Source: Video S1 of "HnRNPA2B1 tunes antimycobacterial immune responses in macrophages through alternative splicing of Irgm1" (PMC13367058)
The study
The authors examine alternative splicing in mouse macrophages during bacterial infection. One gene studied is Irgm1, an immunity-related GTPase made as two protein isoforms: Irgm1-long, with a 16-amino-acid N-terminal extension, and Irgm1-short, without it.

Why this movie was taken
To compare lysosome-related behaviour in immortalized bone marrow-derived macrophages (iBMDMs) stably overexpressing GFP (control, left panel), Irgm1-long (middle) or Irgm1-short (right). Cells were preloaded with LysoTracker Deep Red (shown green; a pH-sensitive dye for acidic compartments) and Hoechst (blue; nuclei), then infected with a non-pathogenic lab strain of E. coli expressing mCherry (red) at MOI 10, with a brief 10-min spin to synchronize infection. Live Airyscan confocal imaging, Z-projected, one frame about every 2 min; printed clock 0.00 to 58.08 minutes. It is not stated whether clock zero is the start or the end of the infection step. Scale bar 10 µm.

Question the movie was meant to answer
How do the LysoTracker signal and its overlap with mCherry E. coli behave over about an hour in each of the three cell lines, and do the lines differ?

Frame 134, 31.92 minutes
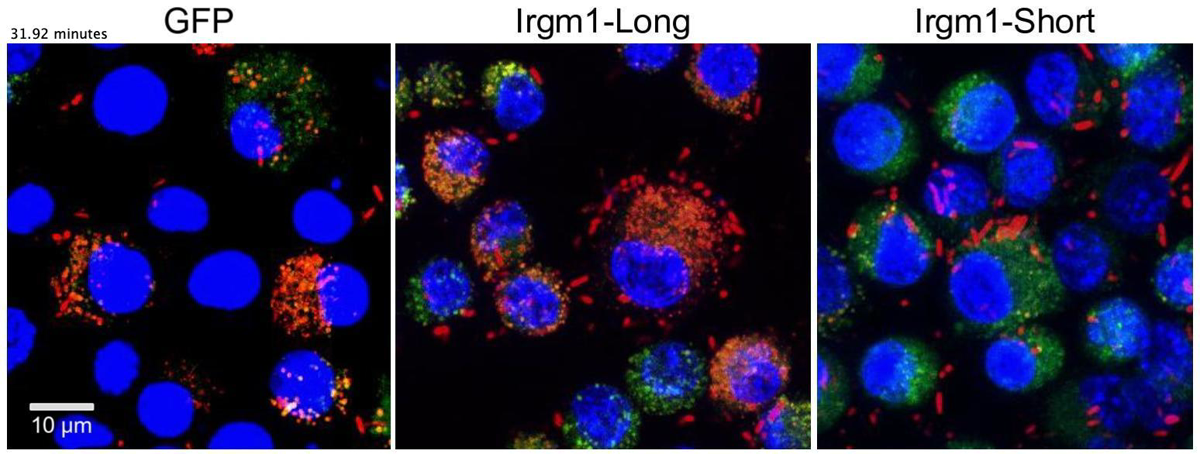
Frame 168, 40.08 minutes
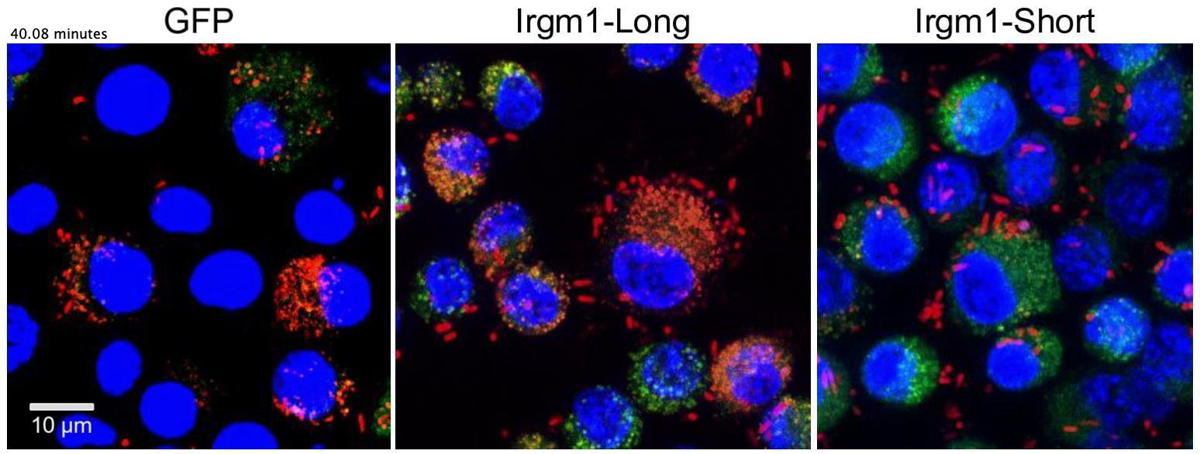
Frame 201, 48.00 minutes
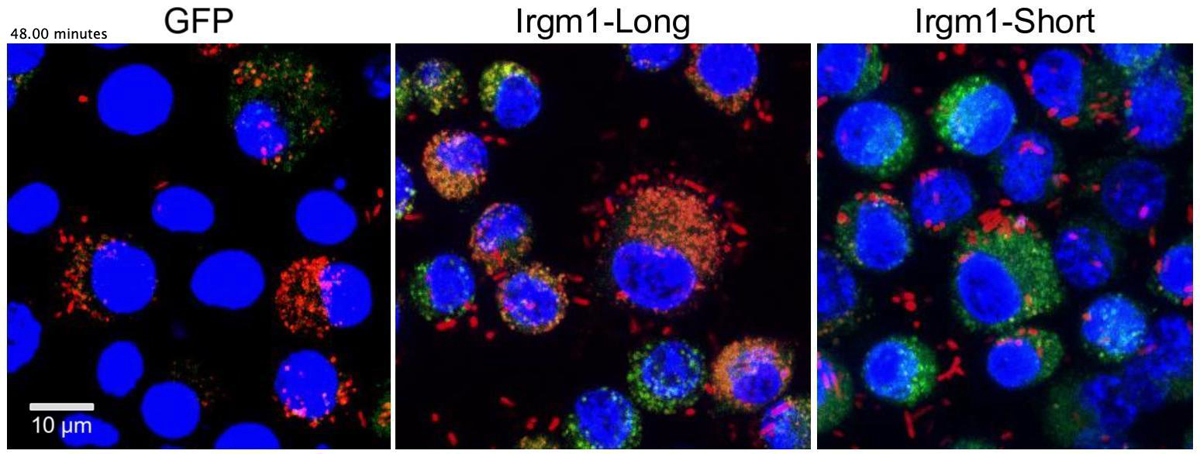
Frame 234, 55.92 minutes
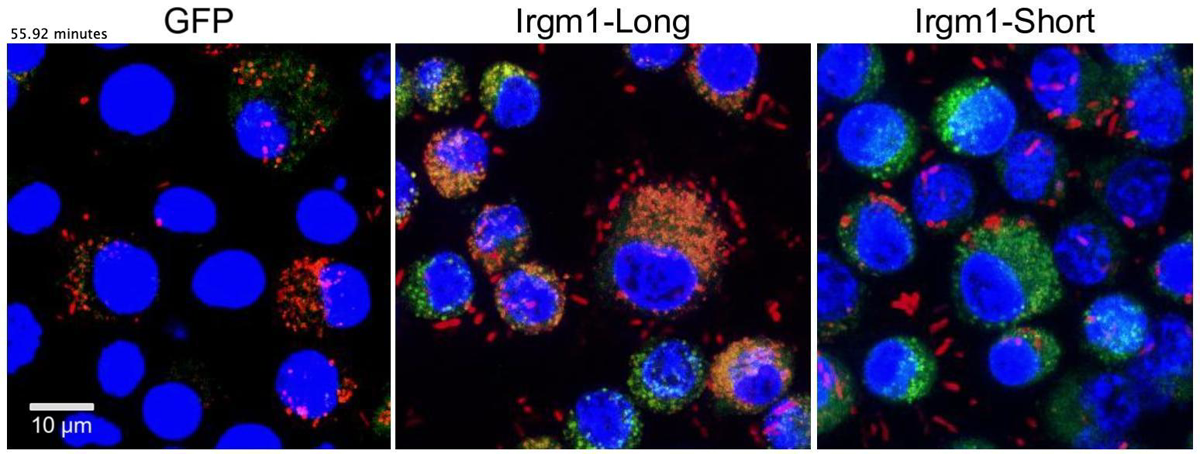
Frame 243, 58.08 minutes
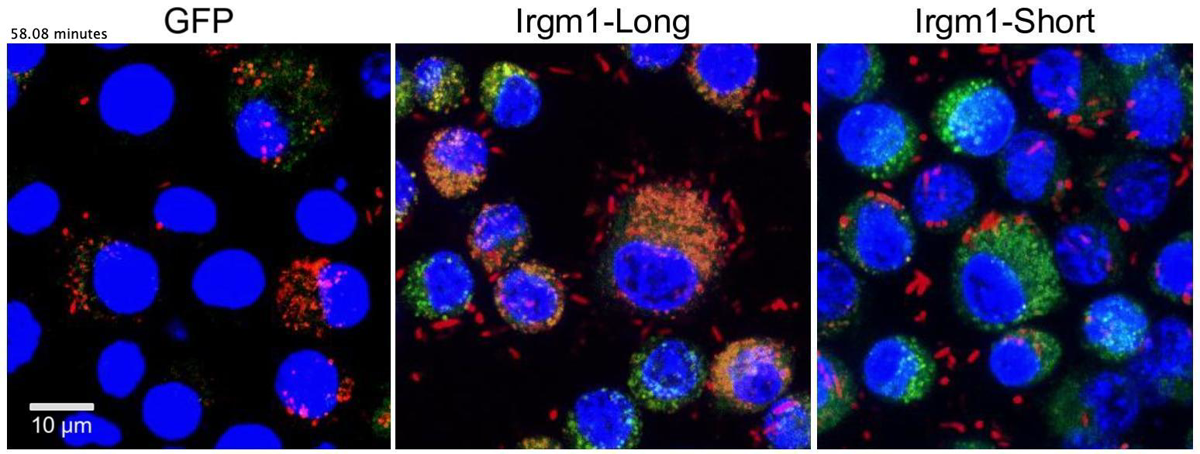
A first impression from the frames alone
LysoTracker loss partly reverses in cells that had become mCherry-dominated. Frames show: the large cell shifts to mCherry dominance by about 16–24 min, then shifts partway back as LysoTracker returns, mainly as an even cytoplasmic signal that spares the nucleus. Inference: the late rise needs dye re-entry, dye released from vesicles into cytoplasm or other membranes, or out-of-focus signal. If dye moved from vesicles into cytoplasm, this would be leak or redistribution rather than re-acidification, and whole-cell intensity would mislead.

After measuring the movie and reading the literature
Acid-dye signal returns as haze, not dots
In one large infected macrophage, and less clearly in its four neighbours, the dye that marks acidic lysosomes fades and partly comes back, but the returning light is smooth rather than dotted, so overall brightness cannot be read as recovery of the lysosomes.

First, what cannot be tested: pH, leak and the source of the dye. These need a luminal pH probe, galectin-3 or dextran, dye washout and raw stacks. There is one movie and one field per cell line, so no isoform claim is made.

LysoTracker collects where acid traps it. The first reader saw that a large Irgm1-long macrophage lost this signal, then regained part of it as an even cytoplasmic glow. That is there. Its mean falls from 50.5 to 14.5 by 24 min and returns to 31.9 by 58 min. All five mixed-vesicle Irgm1-long cells dip and partly recover.

The return looks smooth. Simulating a refill of the same vesicles predicts that 21-57% of the rise should be fine puncta; the five cells gave zero or less. Even a slightly blurred refill predicts more, although one neighbour is too close to call. In the large cell, vesicle-poor cytoplasm brightens about sixfold while red there rises 1.5-fold and the nuclear core stays dark. Clear haze of this kind is present in three of five cells, not all. Red texture in the large cell barely changes, so defocus is a poor main explanation, though green texture alone could not exclude it.

Several measurements limit this reading. In the large cell green rises by about 17 units in vesicle-poor pixels but by about 31 in vesicle-rich ones, so unresolved vesicles or thicker cytoplasm may supply about half there. Green-on-red slope rises slightly. Two green-only neighbours and a large Irgm1-short cell also brighten smoothly, so the behaviour is not special to mixed cells. Four measured GFP cells show no return.

The interpretation is partly supported. Whole-cell brightness cannot be equated with lysosomal recovery. Leak is untested: in the large cell puncta do not fall as haze rises, but in two neighbours they do. I favour late dye on cytoplasmic membranes at about 45%; a freely soluble small dye should enter the nucleus, but that is inference, and the stated imaging medium contained no LysoTracker.

The source paper plots the dip and rebound in Fig 5F and reads higher MFI as better lysosomal function; it does not locate the returning dye in the passages and figures read. Nearest known work is loss and recovery of LysoTracker after lysosomal damage (PMC7224388). What remains new is a measurement caution: smooth rather than punctate return in five cells of one field, with clear haze in three.

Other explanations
1) Leak or redistribution from lysosomes, the first reader's idea (about 20%). For: smooth haze; LysoTracker reports small perforations early (PMC10459729). Against: in the large cell puncta do not fall as haze grows (6.2->6.3) and the loss comes earlier, while smooth signal is also falling; red vesicle texture is retained, against gross rupture. For, in two neighbours puncta do fall during the rise (15.5->11.5; 11.7->9.3 from 16 min), so leak is not excluded there. Decisive test (dextran, galectin-3) cannot be run.

2) Re-acidification/refilling (about 25% as a main contributor; raised after). For: extra rise of about 14 units over vesicle-rich pixels, slope 0.34->0.44, stable green/red correlation and rising bright percentiles. Against: puncta share near zero in 5 of 5 against 0.21-0.57 expected for refill. Refill of vesicles below the movie's resolution would look smooth; raw stacks needed.

3) Focus, out-of-focus light or spreading (about 5% as main cause). Against: large-cell red texture nearly unchanged, 0.173->0.177->0.152; red puncta fraction 0.17->0.15. For: a 1.5-px blur of the first frame matches late green texture; red also rises 1.5x in the crescent; nuclear outline grows about 17% from its minimum; red puncta fraction falls in green-only cells (0.51->0.38).

4) Crosstalk or display artefact (about 5%). Hoechst crosstalk is contradicted by a dark green nuclear core in the large cell with nuclear blue at 205; but cell S2 has green over its nucleus (16->93), probably cytoplasm above it. Global rescaling is unlikely (Fig 5F agrees). Compression could smooth green.

CAUTION on 'mCherry-dominated': red fine structure matches LysoTracker at t=0 (r=0.92), and in one GFP cell red rises 42->78 as green falls 126->31. Photoconversion or crosstalk is possible but untested; PMC11543600 used other far-red dyes.

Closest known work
NEAREST: PMC7224388 (opened): LLOMe-damaged cells lose LysoTracker within a minute and Lysotracker-positive lysosomes recover over hours. Same: loss then recovery. Different: chemical damage, recovery counted in lysosomes. Left as new: in 5 mixed-vesicle macrophages of one field with E. coli, the partial return adds no measurable puncta, with clear inter-vesicle haze in 3.
PMC13367058 (opened): source; rebound plotted as field MFI, not located.
PMC10459729 (opened): acridine orange moves to cytosol on leak and LysoTracker confirms early damage; no rebound.
PMC7254985 (opened): LysoTracker Red/Green fade or lose specificity when lysosomal pH rises; no infection.
PMC5867146 (opened): LysoTracker Red is a P-gp substrate; Hoechst 33342 also listed as extruded.
PMC11543600 (opened): photoblueing of far-red dyes; cites LysoTracker Red photoconversion.
PMC4837601 (opened): GKS-coated lysosomes in Irgm1-null MEFs are mostly LysoTracker-negative; static, opposite genetics.
PMC4341211 (opened): prolonged LysoTracker may raise pH and quench.
All were read as passages. Ten title/abstract searches found no diffuse, nucleus-sparing LysoTracker rebound in phagocytosing macrophages.

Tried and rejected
Repeated frames, drift and saturation handled. Defocus rejected as main cause only with the red control; green texture alone cannot reject it. Hoechst crosstalk rejected for the large cell. Haze in all neighbours rejected: 2 of 4 clear. 'Most of the return lies outside vesicles' narrowed: the red-bin test gives a uniform rise of about 17 plus about 14 more over vesicle-rich pixels. Specificity to mixed-vesicle cells rejected: Lg1, Lg3 and the large Irgm1-short cell behave similarly. My earlier statement that leak is opposed by flat puncta was too wide: it holds for the large cell, while puncta fall in neighbours L1 and L3. Failed nuclear segmentations at some early frames in a check were not used.

